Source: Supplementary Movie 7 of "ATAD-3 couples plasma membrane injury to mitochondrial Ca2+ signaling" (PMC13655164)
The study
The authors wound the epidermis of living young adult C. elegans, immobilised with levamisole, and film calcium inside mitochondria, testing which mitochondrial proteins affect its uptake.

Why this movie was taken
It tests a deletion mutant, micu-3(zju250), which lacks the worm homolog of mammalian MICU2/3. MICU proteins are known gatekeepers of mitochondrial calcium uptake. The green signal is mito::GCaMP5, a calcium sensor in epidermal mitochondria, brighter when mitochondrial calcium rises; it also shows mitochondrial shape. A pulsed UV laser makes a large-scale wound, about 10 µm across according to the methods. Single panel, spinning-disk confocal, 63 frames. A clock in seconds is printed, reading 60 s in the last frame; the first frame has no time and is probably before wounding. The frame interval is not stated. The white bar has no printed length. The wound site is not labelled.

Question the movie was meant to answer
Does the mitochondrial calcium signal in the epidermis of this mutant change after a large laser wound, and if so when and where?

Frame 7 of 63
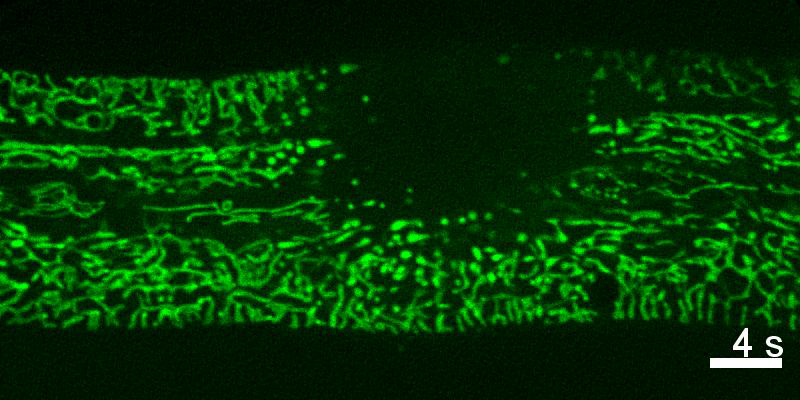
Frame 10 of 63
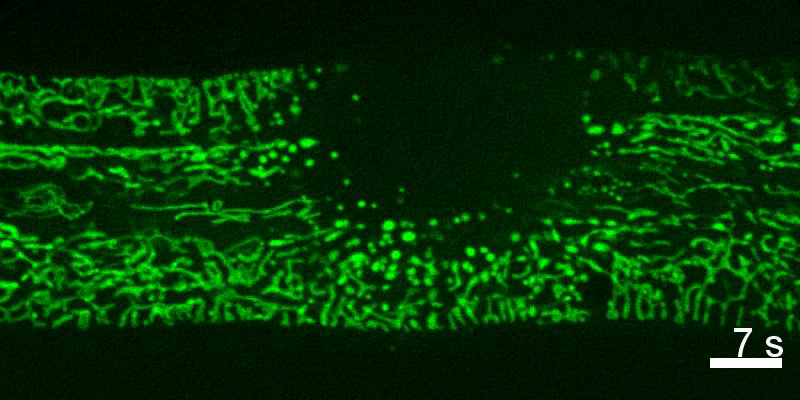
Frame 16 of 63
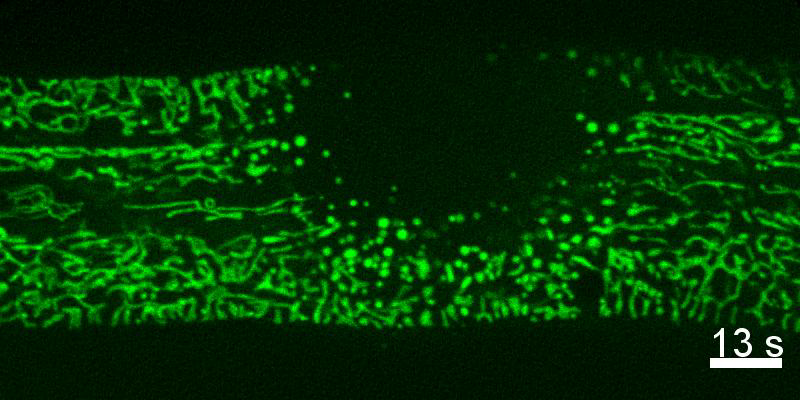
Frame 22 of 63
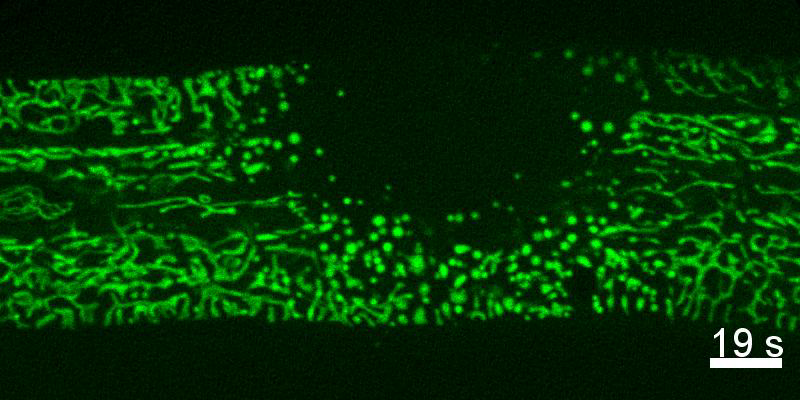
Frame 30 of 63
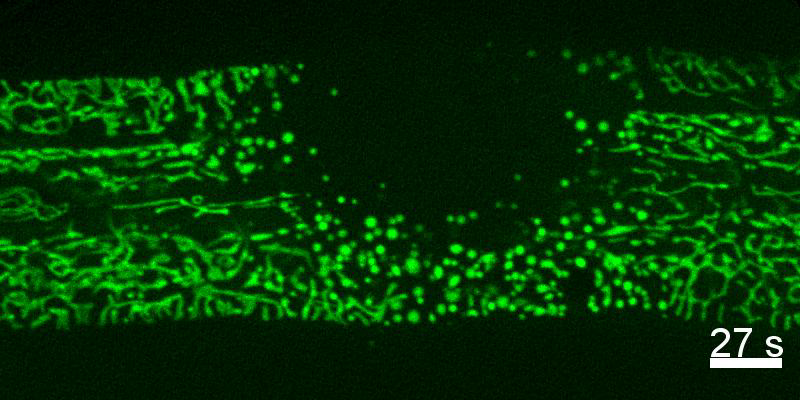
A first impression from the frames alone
Mitochondrial rounding spreads outward for tens of seconds, quickly then slowly, without an evident matrix calcium wave. Tubules that looked intact just after the tear later become rods and beads: in the band beside the gap by 4-13 s, next to the dark notch by 19-28 s, in axial threads by about 35 s and at one body edge by about 51 s. Summed mito::GCaMP5 around the converting mitochondria stays roughly flat, so shape change and matrix calcium appear uncoupled. The fast start and long tail resemble a diffusing or accumulating trigger (cytosolic calcium, osmotic stress, depolarisation) more than direct laser rupture. Earlier published work found that wound-induced fragmentation needs cytosolic calcium and MIRO-1 but not mcu-1 (PMC7044169). The trigger here is inferred.

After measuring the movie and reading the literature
Mitochondria round up outward from a skin wound
In one wounded worm lacking a mitochondrial calcium gatekeeper, thread-like skin mitochondria kept breaking and rounding into beads farther from the wound for a full minute, a wound response already published in normal worms, while the calcium sensor was probably too close to its limit to show whether calcium rose inside them.

What could not be tested comes first: cytosolic calcium, membrane potential, miro-1 and a calcium-insensitive matrix marker are all absent, so the trigger remains inferred, and everything about micu-3 rests on one worm.

A large laser wound opens a gap within a second, and mitochondria around it go on changing shape for the rest of the minute. That is real. In tissue-tracked tiles a bead index of 0.13 rises first at the margin and then outward: the median time to reach 0.20 is about 5 s within 50 px of the gap edge (46 of 46 tiles), 18 s at 50-75 px (91 % of 44), 33.5 s at 75-100 px (81 % of 48) and 57 s at 100-130 px (53 % of 57). At a stricter 0.25, only 15-41 % of tiles beyond 50 px cross, so distal rounding is partial. Segmentation agrees: at 90-130 px objects are 63 px long at 1 s and 21 px at 50 s, and rise from 52 to 83, although pre-wound lengths are noisy. Frames show it directly. The early spread is faster, but line and square-root fits trade places.

The calcium half is weaker. There is no wave like that in the Movie 4 file. Above local background, signal stays within 0.90-1.11 at 50-170 px, but segmented objects brighten 25-30 %, from thickness or calcium. Baseline in micu-3 is about four-fold raised, and the authors invoke saturation. Shape and matrix calcium are therefore not shown to be uncoupled here. In the Movie 4 file the matrix wave fills the field by about 5 s and rounding appears to follow over more than a minute; the index there is confounded, and it fails to show spread in the Movie 3 file. By eye, 3 of 3 scorable large-wound movies repeat the rounding; the small-wound movie does not. Movies 3 and 4 look exchanged relative to their descriptions.

The biology is known. The same laboratory described fragmentation in this tissue spreading 50-70 um over 5-10 min, needing GTL-2-dependent cytosolic calcium and MIRO-1 but not mcu-1. Supplementary Fig. 4 already pictures rounded micu-3 mitochondria at 120 s, with only intensity plotted. Depolarisation is the main rival trigger; osmotic swelling is open too.

What is left as new is one micu-3 worm and a second-by-second front. Wounding micu-3 with and without miro-1, with a calcium-insensitive matrix marker and cytosolic calcium and potential imaging, would decide the cause. I score it as a known response, correctly seen, with an over-read calcium uncoupling.

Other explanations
Triggers may act together; the percentages overlap.
1) Depolarisation-driven shortening. For: CCCP-treated cells depolarise in seconds and mitochondria start rounding within tens of seconds, without fission (PMC5762872); the authors state that potential decreases after wounding, and TMRM in Supp. Fig. 1e looks dimmer at 120 s (WT and mcu-1, not micu-3). Against: object number rises 52 to 83 at 90-130 px, suggesting breakage, though merging before wounding weakens this. About 25 %.
2) Osmotic swelling through the open wound. For: beads are fat and round; a reviewer raised swelling, from mtROS. No volume or osmotic test. About 20 % as contributor.
3) Matrix calcium overload. Not excluded: sensor near ceiling and object brightness rises with rounding. Against: published mcu-1 fragmentation, and the lag seen by eye in the Movie 4 file. About 10 %.
4) Direct laser rupture only. Likely for the first 1-2 s at the margin; against beyond it: median onsets of 18-57 s at 50-130 px. Under 5 % there.
5) Imaging artefact (focus, drift, saturation). Against: two measures and direct viewing agree and far tiles change little (0.12 to 0.14). For: noisy pre-wound length and late far shortening. Under 5 % for the rounding; a real limit on intensity.

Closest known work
Nearest: PMC7044169 (passages opened): same lab, tissue and Micropoint UV wounding; tubular-to-round change spreading over 5-10 min and 50-70 um; calcium/MIRO-1 dependent, typical in mcu-1. Differs: no micu-3 in the passages read, distance quantified rather than a second-by-second front, and calcium-insensitive markers. Its movies were not opened. Left as new: one micu-3 worm and a front time course.
PMC5762872 (passages opened): uncoupler-induced rounding without fission in mammalian cells; no wound or spatial spread.
PMC13655164 (source, opened): this movie; intensity only.
PMC7225088 (abstract opening only): Drp1, calcium and actin in Drosophila wounds; no spreading front in what I read.

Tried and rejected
Diffusion law: line, square-root, power and saturating fits change rank with threshold and region, so none is claimed. 
Hidden matrix wave: the 12-16 % outward rise in tile sums at 1-2 s is mostly haze after local background subtraction, leaving 3-7 % at 75-130 px, no larger than the scatter far away. 
'Flat' intensity: rejected as stated, because objects brighten 25-30 % and the rim falls to 0.62. 
Round-object fraction: noisy before wounding. 
emre-1 rounding while still dim: suggested in stretched frames, but rounding and brightening overlap from about frame 100, so not claimed. 
Index across movies: the Movie 3 file went against the claim (80-120 px ring 0.16 before, 0.18 at 10-40 s, 0.15 at 200 s, no outward spread); Movie 4 starts from a noise-inflated baseline; Movie 5 output was cut off.

